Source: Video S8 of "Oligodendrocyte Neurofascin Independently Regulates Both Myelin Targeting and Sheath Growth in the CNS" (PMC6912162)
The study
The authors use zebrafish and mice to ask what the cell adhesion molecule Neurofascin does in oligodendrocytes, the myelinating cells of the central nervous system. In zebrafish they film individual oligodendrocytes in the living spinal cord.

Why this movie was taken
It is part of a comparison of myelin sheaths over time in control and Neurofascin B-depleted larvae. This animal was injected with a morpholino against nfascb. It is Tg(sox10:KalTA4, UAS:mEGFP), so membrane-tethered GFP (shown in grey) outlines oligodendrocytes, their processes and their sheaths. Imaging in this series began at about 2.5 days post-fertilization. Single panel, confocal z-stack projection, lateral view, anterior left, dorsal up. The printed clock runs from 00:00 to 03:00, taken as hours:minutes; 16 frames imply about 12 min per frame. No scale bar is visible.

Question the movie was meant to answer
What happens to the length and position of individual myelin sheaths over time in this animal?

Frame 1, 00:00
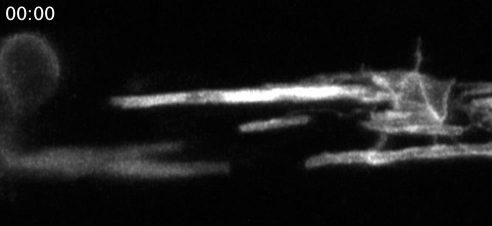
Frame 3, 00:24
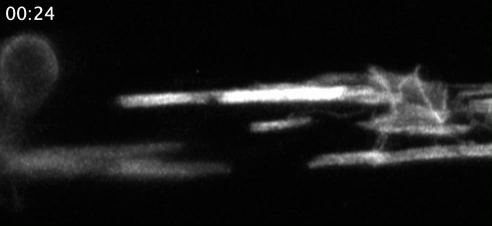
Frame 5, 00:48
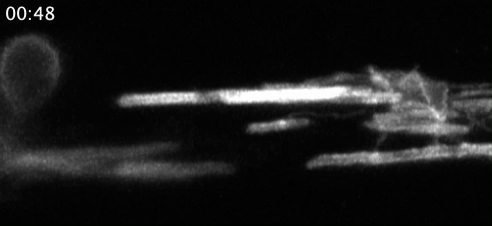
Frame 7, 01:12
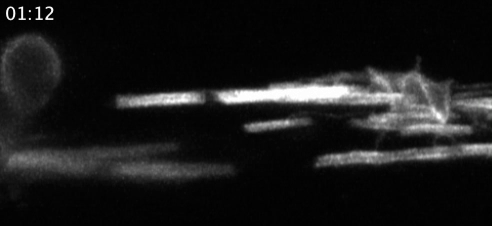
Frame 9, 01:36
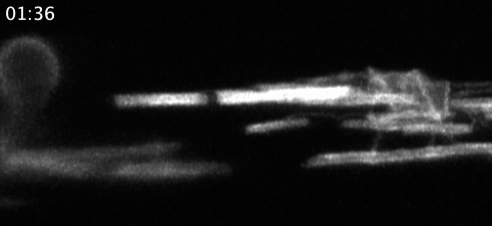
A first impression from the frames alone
The dorsal sheath first grows toward its neighbour, stops at a narrow gap, then grows from its opposite end. Seen: from 00:00 to about 01:00 the bright posterior edge of this sheath advances across the dim stretch toward the facing sheath, so the gap did not form only by loss of a bridge, as the notes say. The edge stays beside a narrow gap until about 01:36, then backs away a little, while the anterior end, nearly still or slightly withdrawn until then, extends clearly to 02:48. Inference: meeting a neighbour may stop growth at one end and redirect membrane or cytoskeletal supply to the other end. Contact limits sheath growth in other work; a delayed switch of growth to the far end of the same sheath is less obvious. One sheath with coincident timing cannot show causality.

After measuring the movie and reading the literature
A myelin sheath's growth shifts between its ends
In one fish larva the bright part of a myelin sheath filled in towards its neighbour, the faint membrane joining the two withdrew to leave a gap, and about half an hour later the sheath grew from its other end; one of three seemingly isolated sheaths in sister movies also switched ends, so the neighbour is not shown to be the cause.

What could not be tested comes first: there is no axon label, no raw stack and no ablation, and this is one sheath. Why its growth moved from one end to the other is unknown.

What is seen is clear but differs from the first reading. The bright posterior edge advances about 1.3 µm towards the facing sheath, mostly in 48 minutes, then slips back 0.4 to 0.9 µm. But from the first frame the space ahead of it already holds dim membrane, about as bright as the sheath's own thin end, joining it to the neighbour. The bright edge moves through membrane already in place. Extra wraps or denser membrane would explain this; that is inference. A dark gap opens only at about 01:00, as the dim membrane is lost on both sides.

The other end is roughly still from 00:12 to 01:24, then extends at about 1.9 µm/h, led by a thin, faint foot. The near end loses brightness meanwhile, but less than half of what the far end gains, and the whole sheath gains.

The contact explanation fits poorly. The segments were already continuous at the start, and far-end growth began after they separated. In mmc4, the one other neighbour-facing sheath measured, the far end extended before the gap closed.

Do sheaths switch ends without a neighbour? Of three with no visible partner, one clearly alternates (mmc8), though its last phase depends partly on threshold. One is ambiguous because registrations disagree (mmc7). One grows at both ends together (mmc10). So switching can occur without a visible neighbour, in 1 of 3, but it is not shown to be the rule. My first draft overstated this. Unlabelled neighbours could also be present.

The best reading, at about 55%, is separate growth bouts at two ends plus a boundary that opened. Opening of the boundary as a trigger (15%) and an overlapping process or second axon (15%) remain open.

Fig. 6G and 6G' show this scene's start and end, dim bridge then dark gap, but mark only the small shrinking sheath; speeds are given per whole sheath. The supplements mmc1 and mmc13, searched by keyword, add only a legend about a shrinking sheath. The nearest paper opened, PMC7523326, describes stalls, retractions and neighbours as barriers; a review of ablation work describes movable boundaries. What is left as new is the timing of one sheath's two ends around the opening of a boundary, in a single case. In the limited search I found no paper reporting that.

Verdict: a partly confirmed, small observation with an unsupported cause.

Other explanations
1. Meeting the neighbour stops the near end and redirects supply to the far end (first reader), about 8%. For: order of events in one sheath, and some near-end loss (about 16 units) during the far-end gain (about 35). Against: the segments were continuous from 00:00; the far end started after the gap opened; mmc4's far end moved before closure; 1 of 3 isolated sheaths switches without a visible neighbour.
2. Withdrawal of the joining membrane frees supply or tension for the far end, about 15%. For: gap at about 01:00, growth at about 01:27; the thin foot is lost at one end and appears at the other; 2 of 3 isolated sheaths do not clearly alternate, so switching may not be routine. Against: n = 1, net brightness gain.
3. The dim bridge was a third process, or the sheaths lie on different axons overlapping in projection, about 15%. For: single view, no axon label. Against: it is in line and has sheath width.
4. Drift, bleaching or display artefact, about 2%. Against: cell body within about 0.5 px; field mean 27.5-28.9.
Remaining 5%: unlisted causes.

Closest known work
Nearest opened: PMC7523326 (passages). Zebrafish sheaths combine retractions, stalls and moderate growth; neighbours and other barriers within 6.5 µm on each side are scored. Same: intermittent growth, neighbours as limits. Left as new: the relative timing of the two ends of one sheath around the opening of a boundary, in n = 1.
PMC6252314 (review, passages), reporting Auer et al. 2018 (original not opened): after ablation neighbours regrow into the gap, and a new sheath can push them back. Same: movable boundary. Differs: injury, no far-end switch in the passages read.
PMC6912162 (source, opened): whole-sheath speed and shrinkage.
PMC10198724 (opened, word search): no match for neighbouring or adjacent sheath, both ends, direction of growth, polarity or asymmetry.
PMC6805957 (abstract only): without paranodal and internodal adhesion, myelin grows over myelinated fibres and above nodes; bears on overlap in a Neurofascin-depleted animal.

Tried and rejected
Corrected from my first draft: mmc7 was counted as a clear repeat from unregistered positions. Four registrations disagree (net shift about 2 to 21 px). With the most stable, 'whole right', the right gains 20 and the left 6 to 2.6 h; both pause; then both grow (left 13, right 10, 3.9-5.1 h). With the soma, the left leads early (17 against 9). Not counted; a check's mmc7 registration had failed.
mmc4: the far end moves 504 to 551 px (frames 18-30) while the gap minimum is below 40; the gap fills above level 55 by frame 36; later the far end goes 553 to 572 (frames 33-42). About 13 px of the first move is cell-body drift, leaving about 34 px.
mmc10: the first tracking line was misplaced; redrawn in a check. Higher thresholds fail as the sheath dims, so the left edge uses level 50.
Whole-sheath sliding: rejected after 00:24, since the bright edge moves about 7-9 px while the anterior end moves only a few. Simple relocation of membrane: not enough, far-end gain about 35 units against near-end loss about 16. Saturation affects the facing sheath. Posterior level 50-110 edges before 01:00 mostly fail because no dark gap exists.

